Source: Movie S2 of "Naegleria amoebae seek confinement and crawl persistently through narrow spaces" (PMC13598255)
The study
The authors film how the non-pathogenic amoeba Naegleria gruberi (strain NEG-M), a model for the brain-infecting N. fowleri, crawls on flat surfaces, between coverslips, in narrow channels and in granular gels.

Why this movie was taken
It shows live, unlabelled cells in 2 mM Tris buffer beside a PDMS block, some regions with open-ended straight channels and one without. Channels are 5 µm tall and 8, 6, 4 or 2 µm wide; no chemoattractant or fluid flow is applied. Imaging is transmitted-light DIC with a 20× objective, so there are no colour markers. On-screen labels name the condition (first frame "8 µm channels", last frame "no channels"); the clips appear to play one after another. In these two frames the open area with cells is on the left and the PDMS on the right. Original imaging was every 2 s for 45 min; the printed clock appears to be min:s and probably restarts with each clip. A 100 µm scale bar is printed in the first frame.

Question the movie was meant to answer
What do the amoebae do at the PDMS edge, and does this depend on whether channels are present and how wide they are?

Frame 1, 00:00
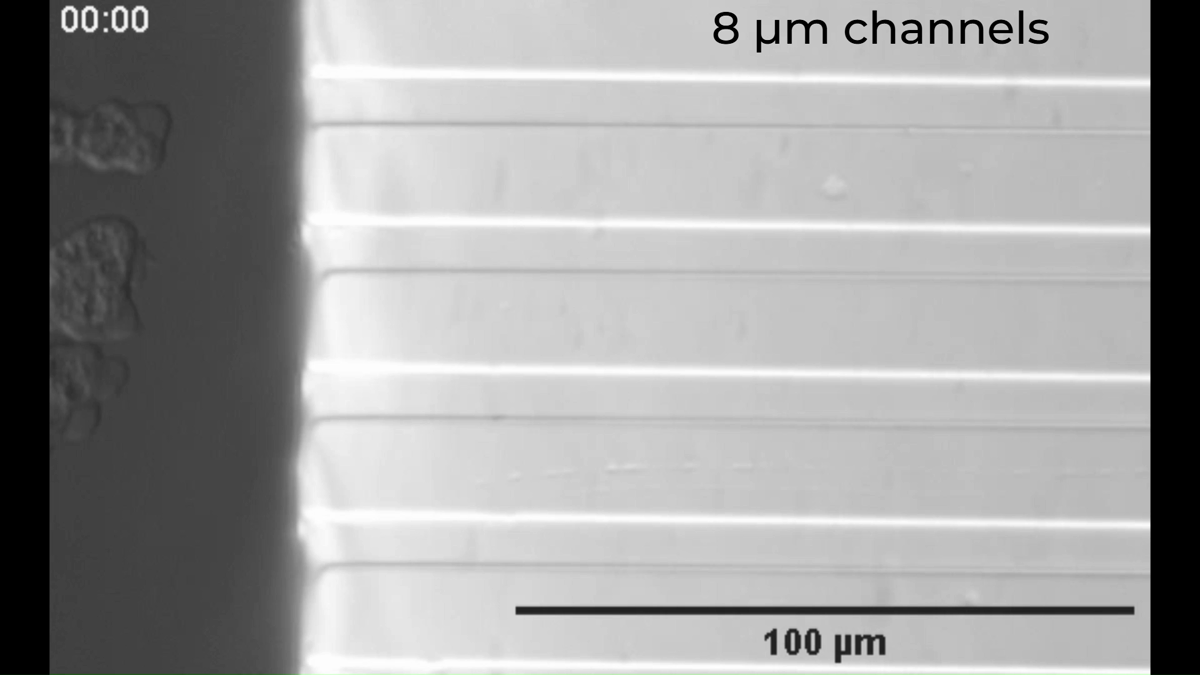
These *Naegleria gruberi* amoebae can crawl in two ways. In earlier work they push out actin-filled pseudopods, while adhesion and contraction bring the rest of the body forward; they can also push out blebs, membrane blisters that myosin-driven contraction of the cortex inflates in other cells, and *Naegleria* has three myosin 2 proteins that bind contractile actin networks [PMC12139777]. The crawling form has no interphase microtubule network, so actin and myosin must do most of the shaping. In dilute 2 mM Tris, water enters by osmosis, and contractile vacuoles are known to expel it.

The experiment asks what a cell does when it reaches a wall, and whether an opening there changes the outcome. With no chemoattractant or flow, entry would have to come from the cell's own exploration and its response to contact and confinement. The cells here measure roughly 12–20 µm across, so even these widest channels, 8 µm wide and 5 µm tall, would require a cell to elongate and squeeze in its granular contents, including its nucleus.

At the start, about three amoebae lie in the open area, still some 20–25 µm short of the PDMS, and every visible channel is empty. Their granular bodies carry smoother, rounded lobes, several on the side facing the block. These are probably protrusions, but outline alone does not separate an actin-filled pseudopod from a bleb, and one frame cannot show whether they are extending.

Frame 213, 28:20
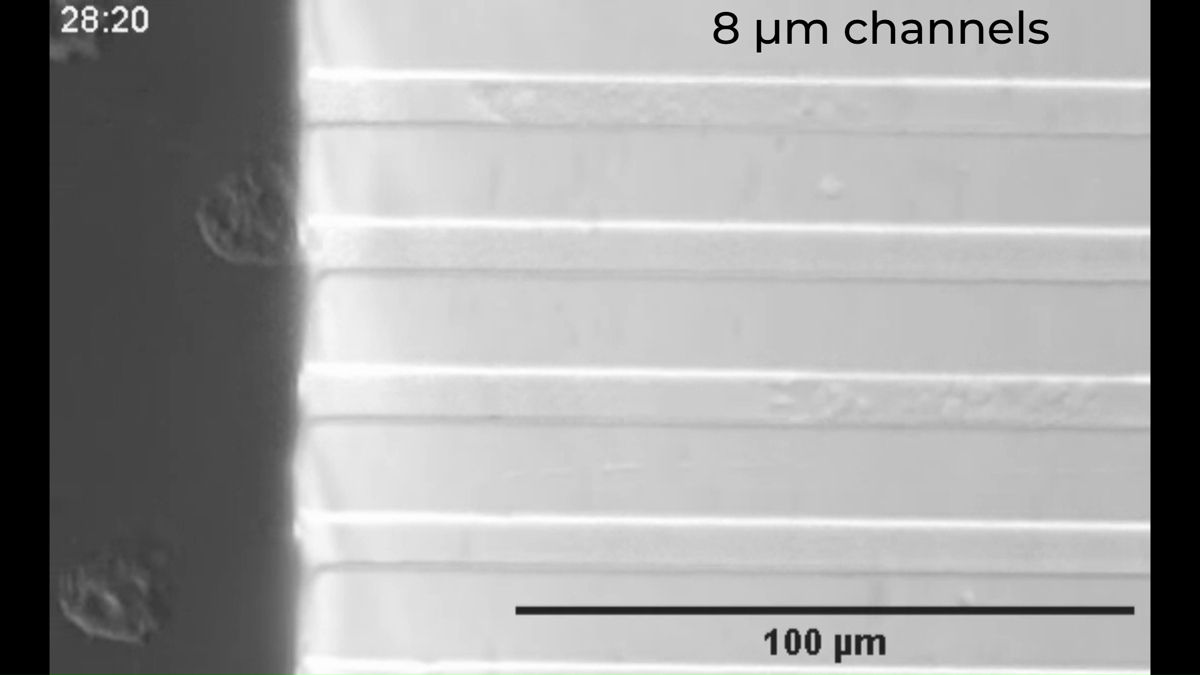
Over these 28 minutes the amoebae not only enter the 8 µm channels but travel straight through them, so confinement tighter than their resting width does not stop them. The first cells reach the wall by 03:10, and their rears leave the mouths at about 04:40 and 06:30. Five cells cross the whole visible length, roughly 130 µm, by about 25 minutes, and two more lie inside at 28:20. The channels therefore empty because cells pass onward.

The moving rears cover about 20–50 µm/min. Inside, each cell is a granular plug about 50–65 µm long, and that length of an 8 × 5 µm channel holds about the volume of a 16 µm sphere, so one squeezed cell can account for it.

Entry is not always final. In the second channel, cytoplasm from a cell at the mouth reaches about 45 µm in by 24:00 and is withdrawn by about 26 minutes, and another front shortens from about 67 to 33 µm before its body follows. The slow step is thus choosing to bring the body in, during which cells flatten along the PDMS between openings.

A front driven by actin assembly or pressure, with grip or friction on the walls, probably drives transit. No supplied attractant is needed, but preference over chance encounter remains untested.

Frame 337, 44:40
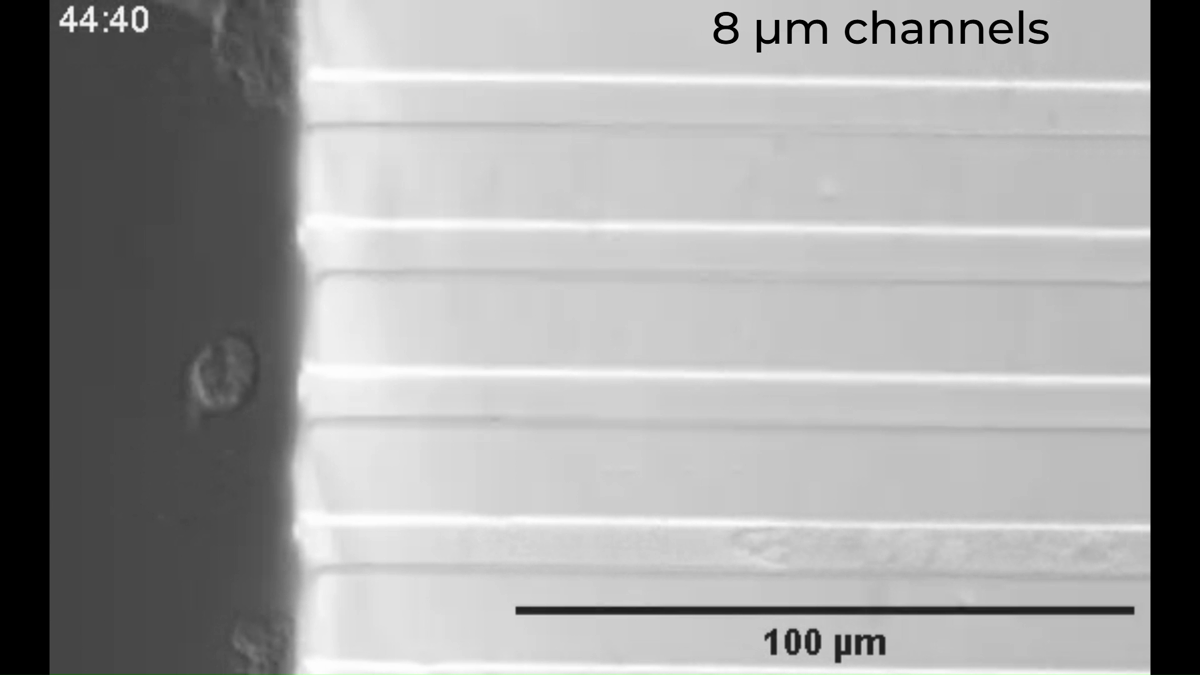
The amoebae keep passing through the channels in one direction: once fully inside, none turns back within view. In the lowest channel, a cell bulges from the mouth at 36:20 and 39:10, lies wholly inside by 42:00, and has its rear about 70 µm in by 44:40. That rear advanced roughly 50 µm in 2:40, about 20 µm/min. Cells in the three other channels also bring their bodies inside and leave the view at the far side, the quickest crossing in about 3 minutes.

Getting the body through the opening is slower than the transit. In the top channel a front reaches about 56 µm in by 37:10, shortens to about 32 µm by 38:20, then extends again, and the rear lets go of the mouth only near 40:00, after which the cell is gone from view in under 4 minutes. The granular interior and nucleus probably have to be reshaped at the opening, while the walls then limit turning and keep one front dominant.

The tapered trailing end fits a retracting rear, probably pulled in by actomyosin. Clear rounded compartments within the confined cell may be vacuoles, perhaps contractile ones. Other amoebae remain outside, so entry is frequent but not immediate.

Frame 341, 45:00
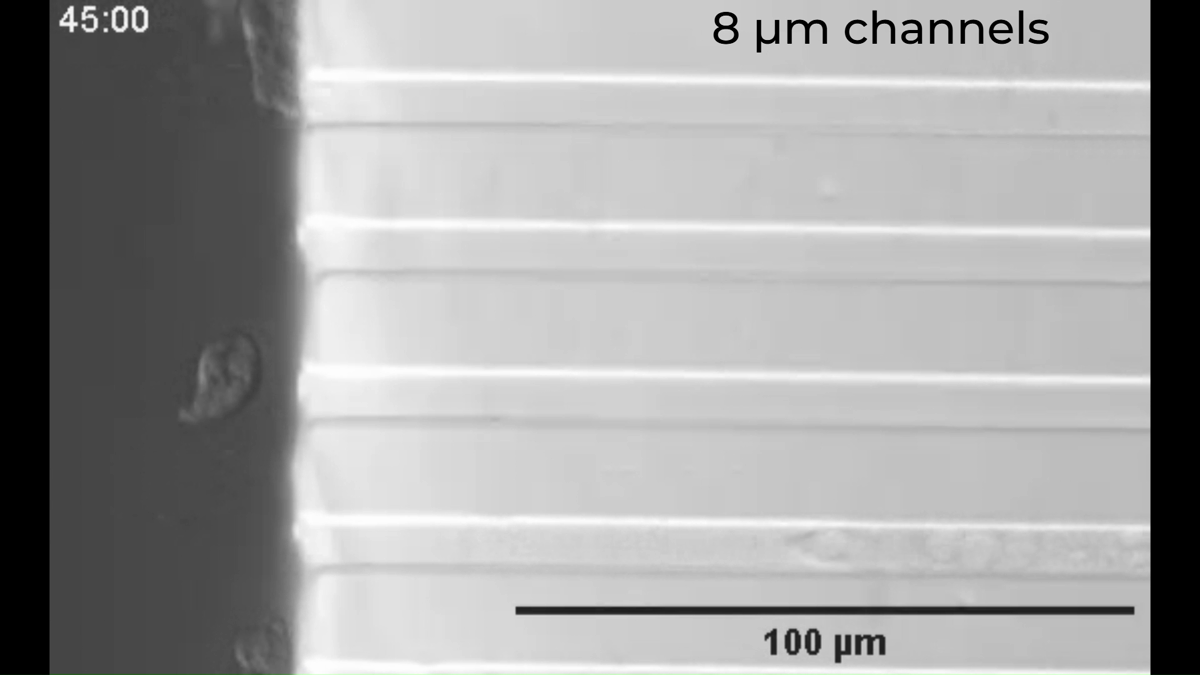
The confined amoeba keeps moving in the same direction, with no pause or reversal. Its tapered rear advances about 9 µm in 20 s, to nearly 80 µm from the mouth. That is close to 28 µm/min, somewhat above the earlier average of 20, though one short step cannot establish acceleration. Its granular contents still span the channel and now run out of view, so front movement and any length change cannot be judged. The rear is probably pulled along by actomyosin contraction behind an actin-driven front.

Just ahead of the rear tip, a clear rounded compartment now looks larger, roughly 4 to 6 µm. A filling contractile vacuole would fit, since they often sit at the back in *Naegleria*, but a flattened or refocused food vacuole could look the same.

Outside, one amoeba draws out from round into a teardrop with a trailing tail, polarizing with little net travel. Another now lies along the PDMS at a channel mouth, but has not entered.

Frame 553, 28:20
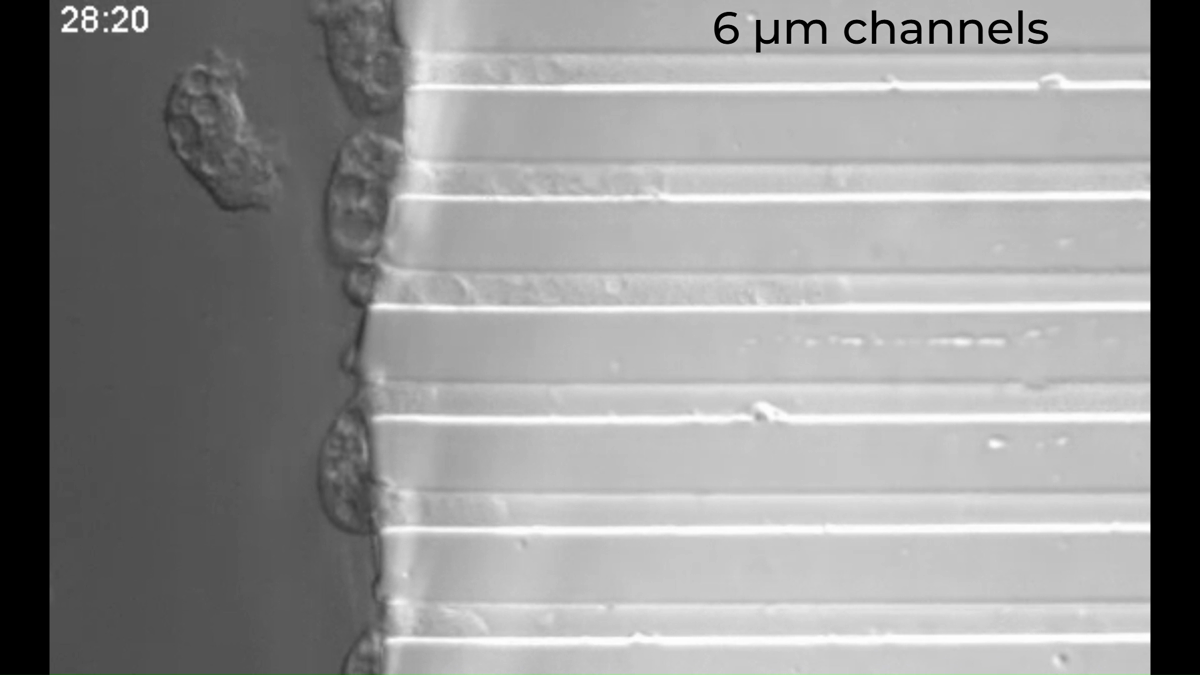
In a new clip, narrowing the channels to 6 µm does not stop passage. By 28:20 two amoebae have crossed the whole view, in the second and fourth channels, each with its rear leaving the mouth between about 20 and 24 minutes. The faster one's rear covers roughly 28 µm/min, the slower one about 16. The channels stay empty until the first cell touches the PDMS at about 11 minutes, so early vacancy reflects cell supply rather than refusal.

Many entries are only probes. In the top channel, cytoplasm fed by a wall-bound body reaches about 40, 48 and 60 µm in succession and shortens each time. In the third, a 45 µm probe is withdrawn by 23 minutes, then another front advances to about 75 µm by 28:20 with only a roughly 5 µm bulge left outside. Its volume suits one cell. So cytoplasm inside a mouth does not mean that the cell has committed.

From about 25 minutes one body lies against the wall across the fourth and fifth mouths, with a short front in each. A single cell can therefore explore two openings at once, probably with fronts competing for the same contents. Unequal cell supply prevents comparing entry rates with 8 µm channels.

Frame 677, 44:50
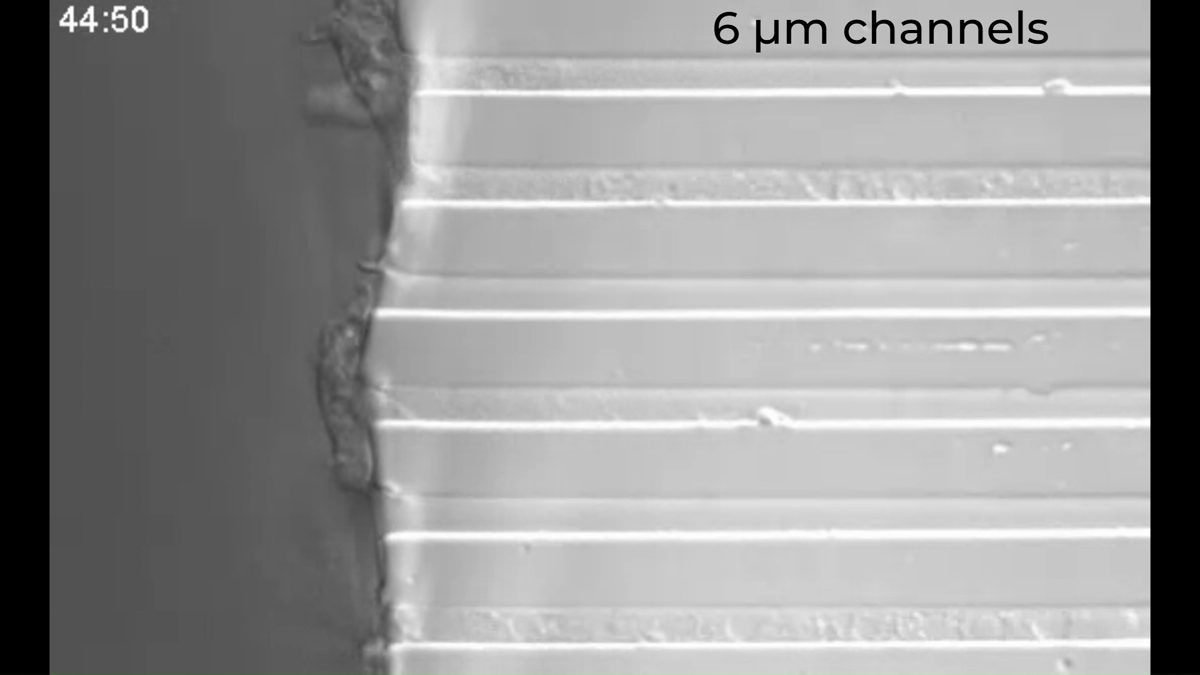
One amoeba now shows how probing turns into passage in the 6 µm channels. Its body lies against the wall across the fourth and fifth mouths, with a rounded front in each, for more than 10 minutes; the two reach only about 20–30 µm. Just after 36:20 the upper front is gone and the whole body pours into the lower channel within about a minute, then crosses the view by 39:30, near 40 µm/min. This is what competing fronts sharing one body would do once one of them wins.

Elsewhere probes keep cycling. In the top channel the front reaches about 70 µm near 31, 37 and 43 minutes and shortens after each. In the second, a front reaches about 75 µm by 32:00 and is withdrawn, before a later cell gets fully inside at about 43:00. The third channel's cell pulls in its last bulge just after 28:20, has its rear about 70 µm in by 31:10, and leaves the view, so commitment there is onward. In the lowest channel one cell crosses and a follower is inside by 44:50.

Pressure or actin assembly could extend each front, and actomyosin contraction probably empties the loser. What tips the balance, perhaps passage of the bulky contents or nucleus, is a guess because the nucleus is not resolved.

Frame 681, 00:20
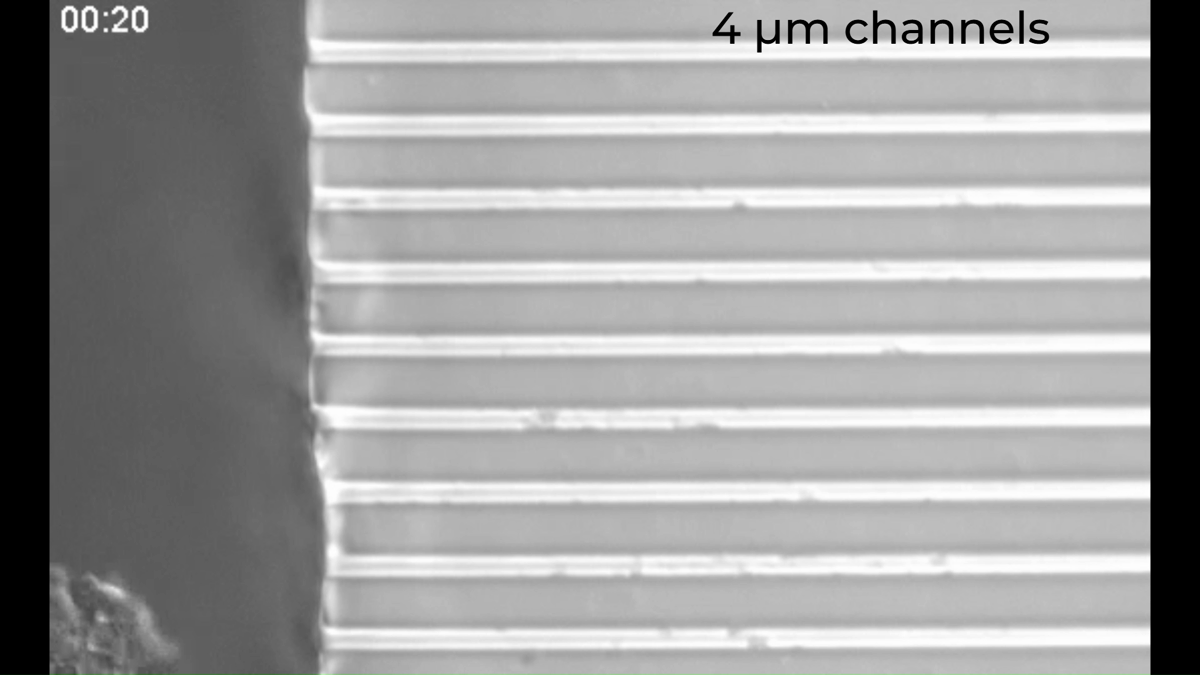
A new trial begins with the channels narrowed to 4 µm, and an amoeba, or a small group, is already advancing toward the PDMS without touching it. Its leading margin moves about 9 µm in 20 s, roughly 27 µm/min and similar to the transit speeds in wider channels, leaving about 25 µm to the wall. The rounded lobes at that margin are probably actin-driven pseudopods. Because the rear lies out of view, this could be whole-cell travel or just forward extension.

No cell has visibly entered. The small irregularities inside several channels stay fixed over the 20 s, so they are probably debris or wall defects. With no cell yet at the mouths, this says nothing about refusal.

The geometry is now more demanding: a 16 µm-diameter cell would stretch to about 105 µm in a 4 × 5 µm channel. *Naegleria* nuclei are typically around 3–5 µm, so the nucleus may start to matter here.

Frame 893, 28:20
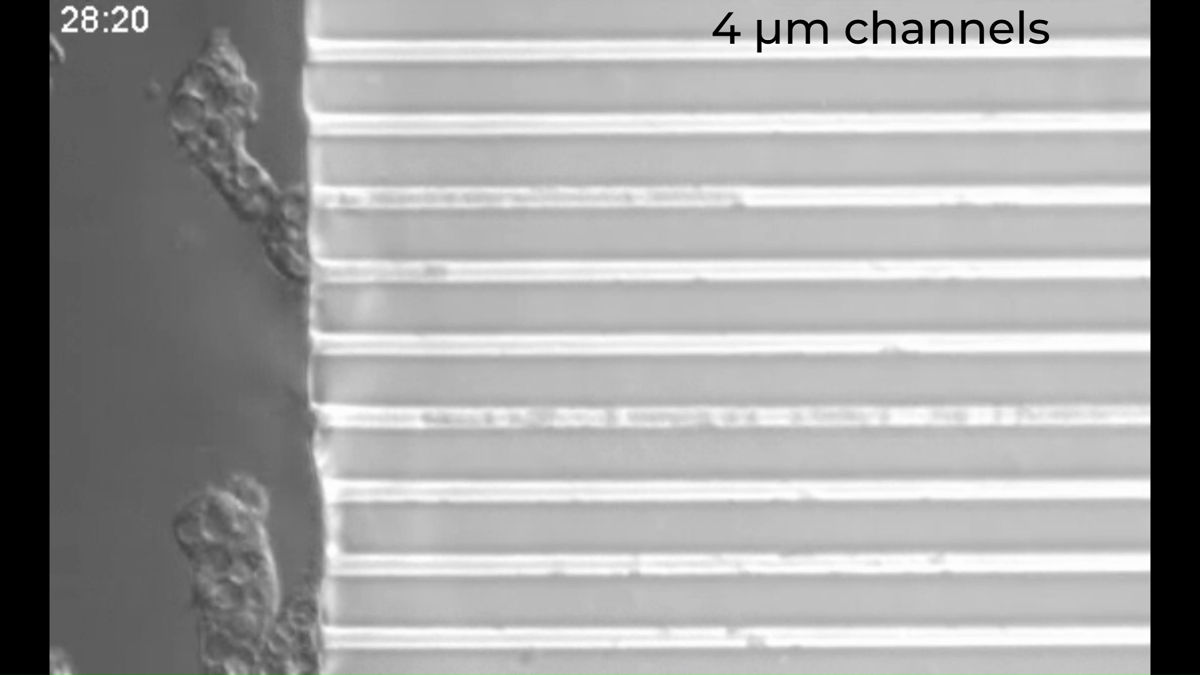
At 4 µm the amoebae still enter, but most attempts are long, reversible probes that the same cells repeat. In the seventh channel from the top, cytoplasm reaches about 75 µm at 14:20, shortens to under 30 µm, extends again to over 60 µm near 22 minutes and is gone by about 25. In the ninth it reaches about 70 µm near 17:40, falls back, and reaches over 70 µm again near 24 minutes before withdrawing. Shorter probes come and go in the third, fourth and fifth channels.

One cell commits fully, in the sixth channel, and only on a second attempt. A roughly 40 µm probe there is withdrawn by about 14 minutes; a new front starts near 21 minutes, and a body still bulges outside at 24:00. By 28:20 no body remains at that mouth, and granular cytoplasm runs from about 19 µm inside to beyond view, over 120 µm long. One large cell could fill that, though two in file cannot be excluded.

Cell bodies flattened along the PDMS often span several mouths, with cytoplasm in adjacent channels at once, as in the third and fourth at 28:20 (about 73 and 22 µm). A single cell is probably feeding both, which supports my competition idea. A nuclear bottleneck would also explain long probes that fail, but no nucleus is resolved.

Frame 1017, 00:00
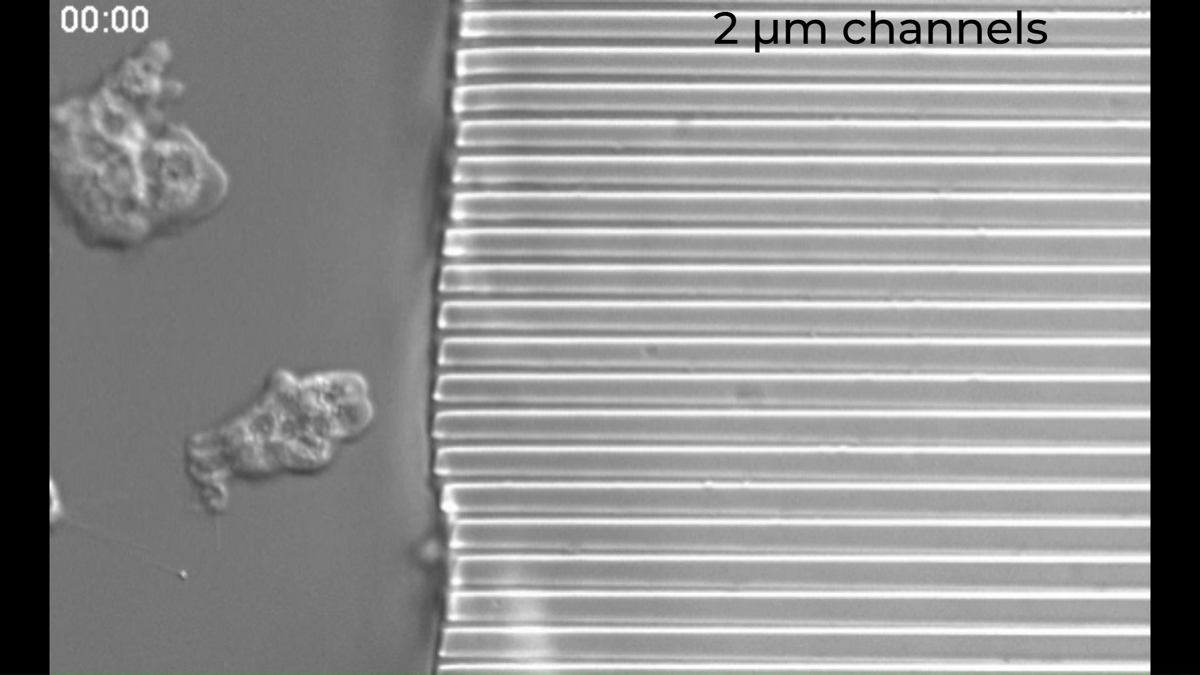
Before the clip changes, a 4 µm amoeba reverses after its whole body is inside. In the third channel a rear leaves the mouth near 31:00 and reaches about 104 µm by 39:40. It then moves back, followed without a break, to about 52 µm by 43:20, near 14 µm/min, with no cell at that mouth, before withdrawing to about 66 µm by 44:30. A confined cell probably exchanged its front and rear, so narrow walls do not lock in one direction.

Long entry by part of a body is also reversible. A cell at the second channel probes about 23 µm by 31:10 and nearly 80 µm by 36:50, leaving roughly a 10 µm bulge. By 39:40 that cytoplasm is gone, a larger body lies outside, and a new probe enters the channel above. This fits competing fronts, and shows that a small remaining bulge does not guarantee commitment. Only the sixth channel's cell leaves the view, its rear advancing about 10–13 µm/min, slower than in most wider-channel transits, probably from drag or a squeezed nucleus.

A 2 µm trial now begins with the channels empty. The nearest amoeba, about 11 µm from the wall, has a lobed front facing it and a narrow tail behind, probably a uroid. Its nucleus would have to deform strongly to fit.

